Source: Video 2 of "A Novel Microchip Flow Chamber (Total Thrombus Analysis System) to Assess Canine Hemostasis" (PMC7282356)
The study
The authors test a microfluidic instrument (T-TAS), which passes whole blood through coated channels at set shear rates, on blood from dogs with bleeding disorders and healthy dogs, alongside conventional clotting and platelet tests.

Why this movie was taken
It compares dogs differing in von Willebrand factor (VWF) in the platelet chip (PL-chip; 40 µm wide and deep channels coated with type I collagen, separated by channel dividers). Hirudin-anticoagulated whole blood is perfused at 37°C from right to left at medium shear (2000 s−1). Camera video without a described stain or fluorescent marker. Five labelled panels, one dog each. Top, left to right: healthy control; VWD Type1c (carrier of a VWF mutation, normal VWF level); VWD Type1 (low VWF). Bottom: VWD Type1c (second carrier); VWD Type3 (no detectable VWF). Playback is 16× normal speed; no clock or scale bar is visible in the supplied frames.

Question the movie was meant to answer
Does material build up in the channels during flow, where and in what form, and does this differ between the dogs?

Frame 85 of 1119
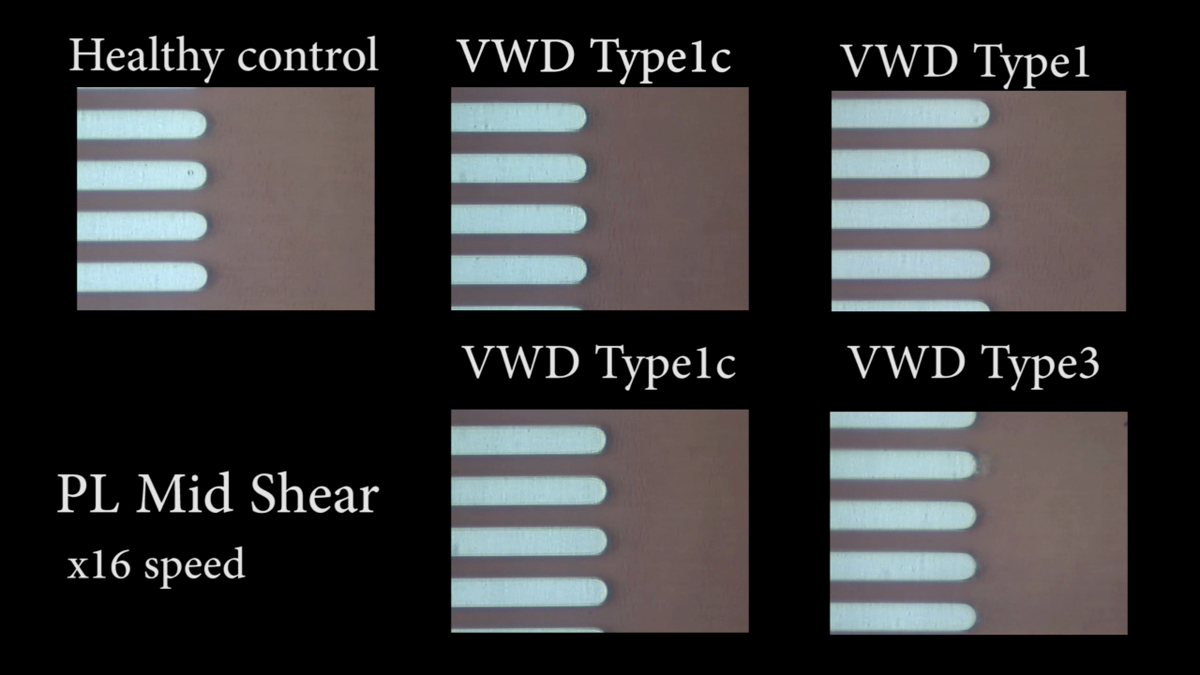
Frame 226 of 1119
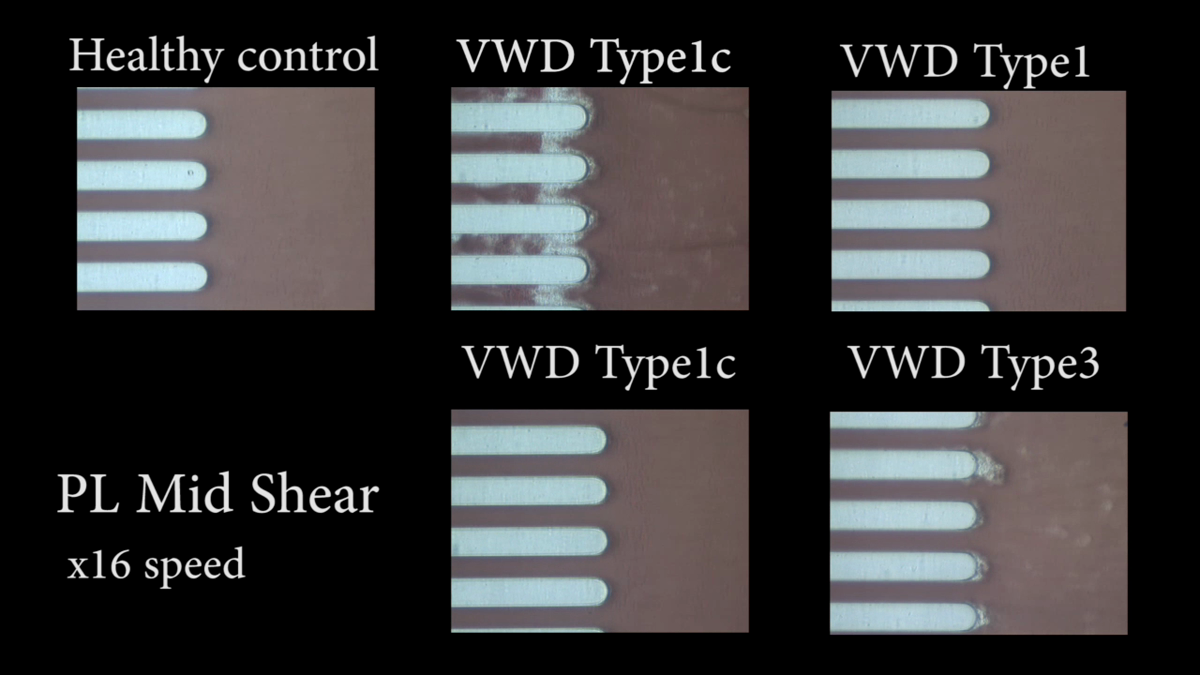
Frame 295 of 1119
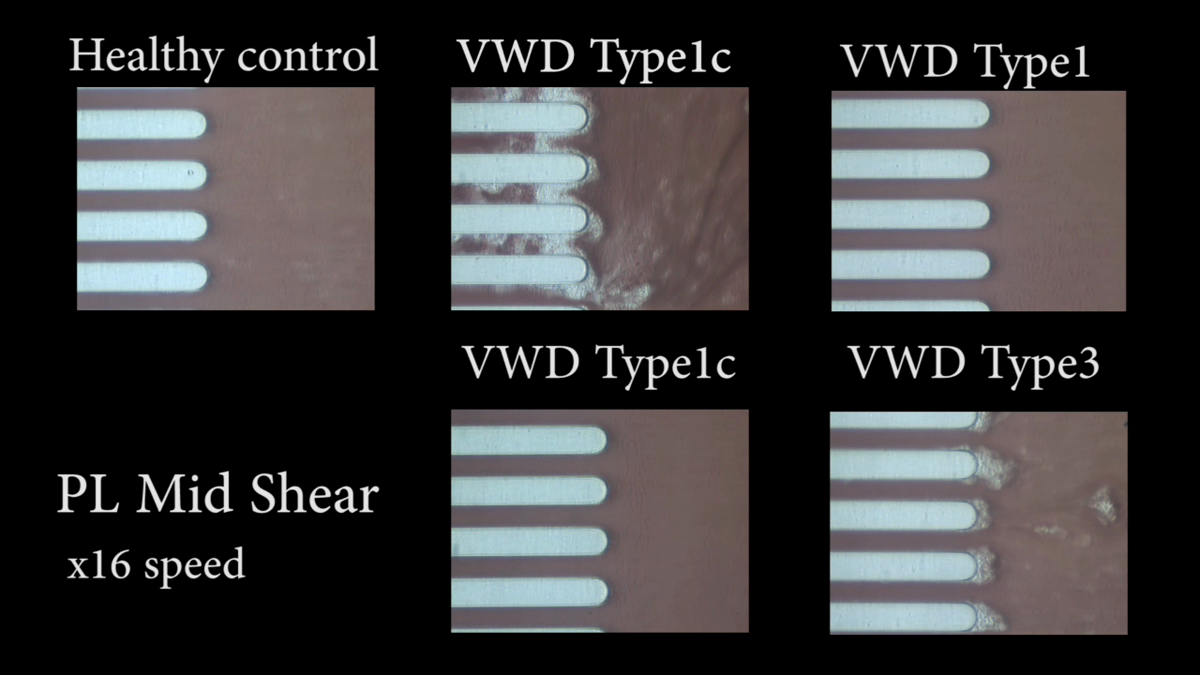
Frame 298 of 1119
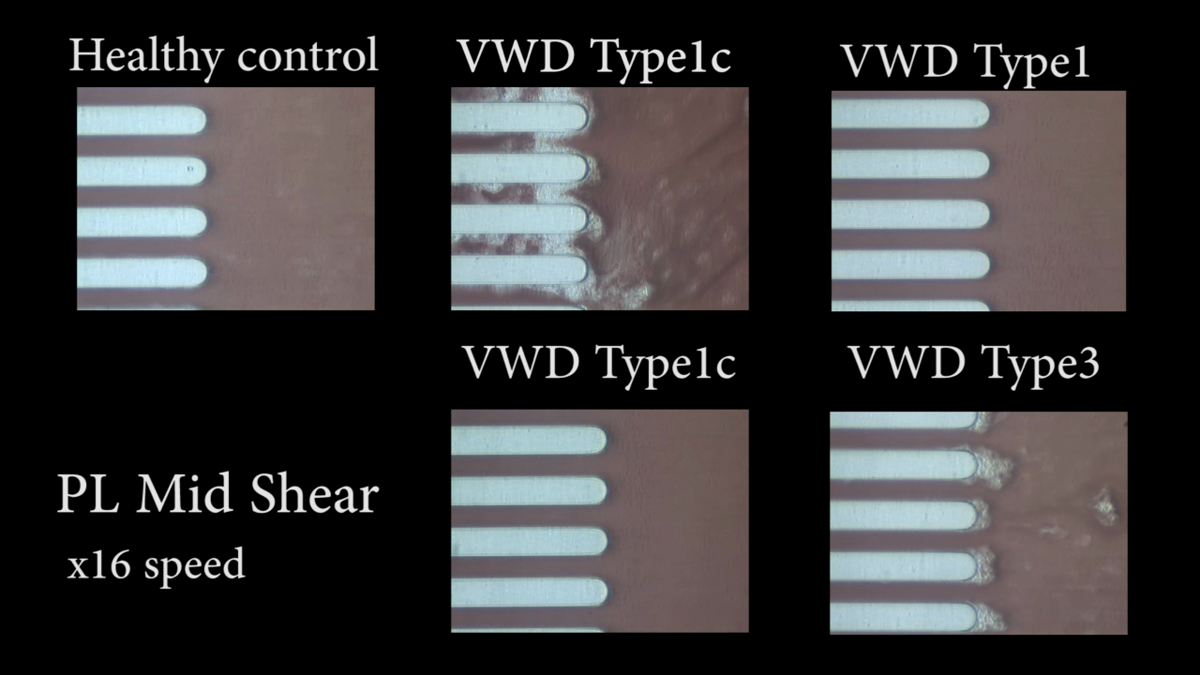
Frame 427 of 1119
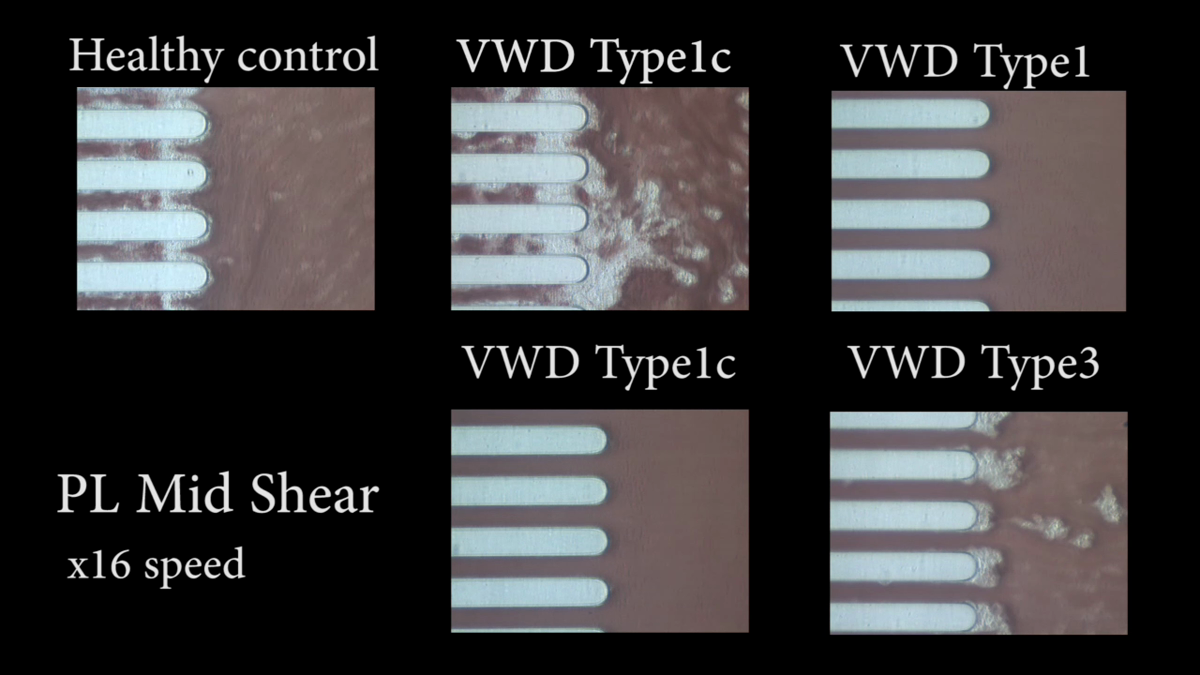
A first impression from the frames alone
Aggregation starts almost together in all visible channels in two dogs but spreads from one divider in a third. Seen: the first carrier has clear channels at 128, rims at all visible tips and flanks at 160, and bridges across the mouths by 192. The control is nearly clear at 351 and rimmed at all visible tips at 383. The second carrier instead starts along one divider's flanks (989-1021) and involves neighbouring channels later. Inference: near-simultaneous onset after a long quiet phase suggests a shared trigger, such as a slowly completed VWF or thin platelet layer reaching a threshold, activation in the common upstream blood, or a pump change. Sequential onset fits rare local nucleation followed by redistribution of flow. These could be two modes of thrombus initiation that a single occlusion time would hide.

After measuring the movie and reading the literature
Neighbouring channels clog closely together unless clogging is late
In five of six films of dog blood that clogged parallel collagen-coated channels, the four measured channels began to clog within about 20 seconds of each other, and in the sixth, where clogging came last, they were spread over about 80 seconds; the six films form a range rather than two kinds of clot start, and the cause was not tested.

What cannot be tested comes first: these films carry no flow per channel, label, inhibitor or repeat run, and show four or five of 25 channels. They can time deposits but cannot show why channels start when they do.

Seen: clogging is near-synchronous in 5 of 6 runs that clog. At one setting the four gaps begin within 10-40 frames, about 5-21 s, in the control and first carrier at both shears and in the second carrier at low shear. The second carrier at mid shear is the exception at 154 frames, about 82 s. The panel without deposit gave zero. Relative scatter, 2.4-4.6% against 7.2%, differs far less than absolute scatter and overlaps when the threshold changes.

Two details of the first reading are wrong. The control already has deposit on its lowest divider by about 305-321 and closes from there. The late carrier has caps on three divider tips long before one divider's flanks fill. The quiet phase is not empty: tips are clearly coated before the gaps in 4 of 6 runs.

The proposed two modes are not supported. The second carrier, staggered at mid shear, is mostly synchronous at low shear, and scatter relative to filling time runs continuously from 0.75 to 6.2, with the supposedly synchronous control at 4.6. Scatter and delay rise together in five of six threshold settings, but this leans on one late run. The 8-fold range also counts against my own simplest account, one process merely slowed down, which I now hold at about 45%.

Coupling remains open. Later gaps fill faster in 6 of 6 runs, but timing noise can create that pattern, and spread widens again later in two runs. Neighbour-to-neighbour order passes a reordering test in none of six runs, although with four gaps the test is weak. A focus jolt precedes onset only in the control. Published pressure is flat then steep for the control and one carrier, at times close to bridging.

The paper reports whole-chip pressure and deposit shape, not timing between channels, in the text and figures opened. A lag on collagen attributed to VWF adsorption, averaging over parallel channels and the passage from cooperative to uncorrelated clogging in colloids are published. The onset times here are a small addition of a known kind.

One lead: in the single dog without VWF, tips are coated together yet mouths close in series by a curtain. VWF as the cause is untested.

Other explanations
1. Coupling between channels, about 30% as the main cause and possible alongside the above. For: later-starting gaps fill from 3 to 12% faster in 6 of 6 runs (rho -0.74 to -0.95), and spread shrinks by then in 6 of 6 (154 to 120, 40 to 34, 32 to 18, 16 to 12, 12 to 8, 10 to 8). Against: four gaps per run, and noise in the onset time alone produces such a negative correlation; spread widens again at 25% area in the low control (66) and mid first carrier (36); neighbours do not start in significantly ordered sequence in any run (fraction of orders as smooth or smoother 0.083 at best, 0.083 in three runs, 0.5 in mid second carrier, 0.917 in two). The late run's 'spread from one divider' is therefore not established as neighbour coupling.
2. Two distinct modes, about 12%. For: the late run has the largest scatter and starts on both flanks of one divider. Against: the same label is mostly synchronous at lower shear; three tips were already seeded; the control groups with it by spread/rise. Not excluded.
3. Different channel entrances, coating or lighting across the field, about 8%: the lowest gap is first in 3 of 6 runs. Untested.
4. Pump change or refocus, about 3%: only the control has a jolt before onset; published traces for control and one carrier are flat then steep. The traces are not shown for the second carrier.
5. Activation in upstream blood, about 2%: not tested.

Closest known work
PMC3552855 (passages opened): nearest on biology. Human blood on type I collagen, four independent channels; lag at 1500 s-1 falls from 189 to 47 s after plasma pre-incubation, attributed to VWF adsorption. Differs: channels do not share flow; no timing between neighbours.
PMC4729824 (passages opened): 12 parallel channels read by one pressure; says parallel channels average out local events. Differs: no per-channel onset in passages read.
PMC5890277 (passages opened): nearest on the two-mode idea. Colloids in parallel pores pass from cooperative, neighbour-to-neighbour clogging to uncorrelated clogging, depending on primary clogging rate against cake spill-over. Differs: particles, not platelets.
PMC6102238 (passages opened): clog growth rises about threefold as other pores clog. Differs: colloids at fixed pressure.
PMC11885686 (passages opened): T-TAS review, chip-wide pressure only in passages read.
PMC7282356: source. Left as new: per-channel onset times for canine blood in the T-TAS platelet chip, six occluding runs.

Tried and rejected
First thresholds used a baseline contaminated by stage jolts; redone with quiet baselines. Doubling-time fit failed in the mid second carrier because background drift crossed threshold at frame 1. Time to 50% area dropped because plugs break and reform. A travelling wave was tested by reordering gaps and not supported in any single run. My earlier account, one process that simply runs slower, was weakened by the 8-fold range of spread/rise time and lowered from about 70% to 45%.

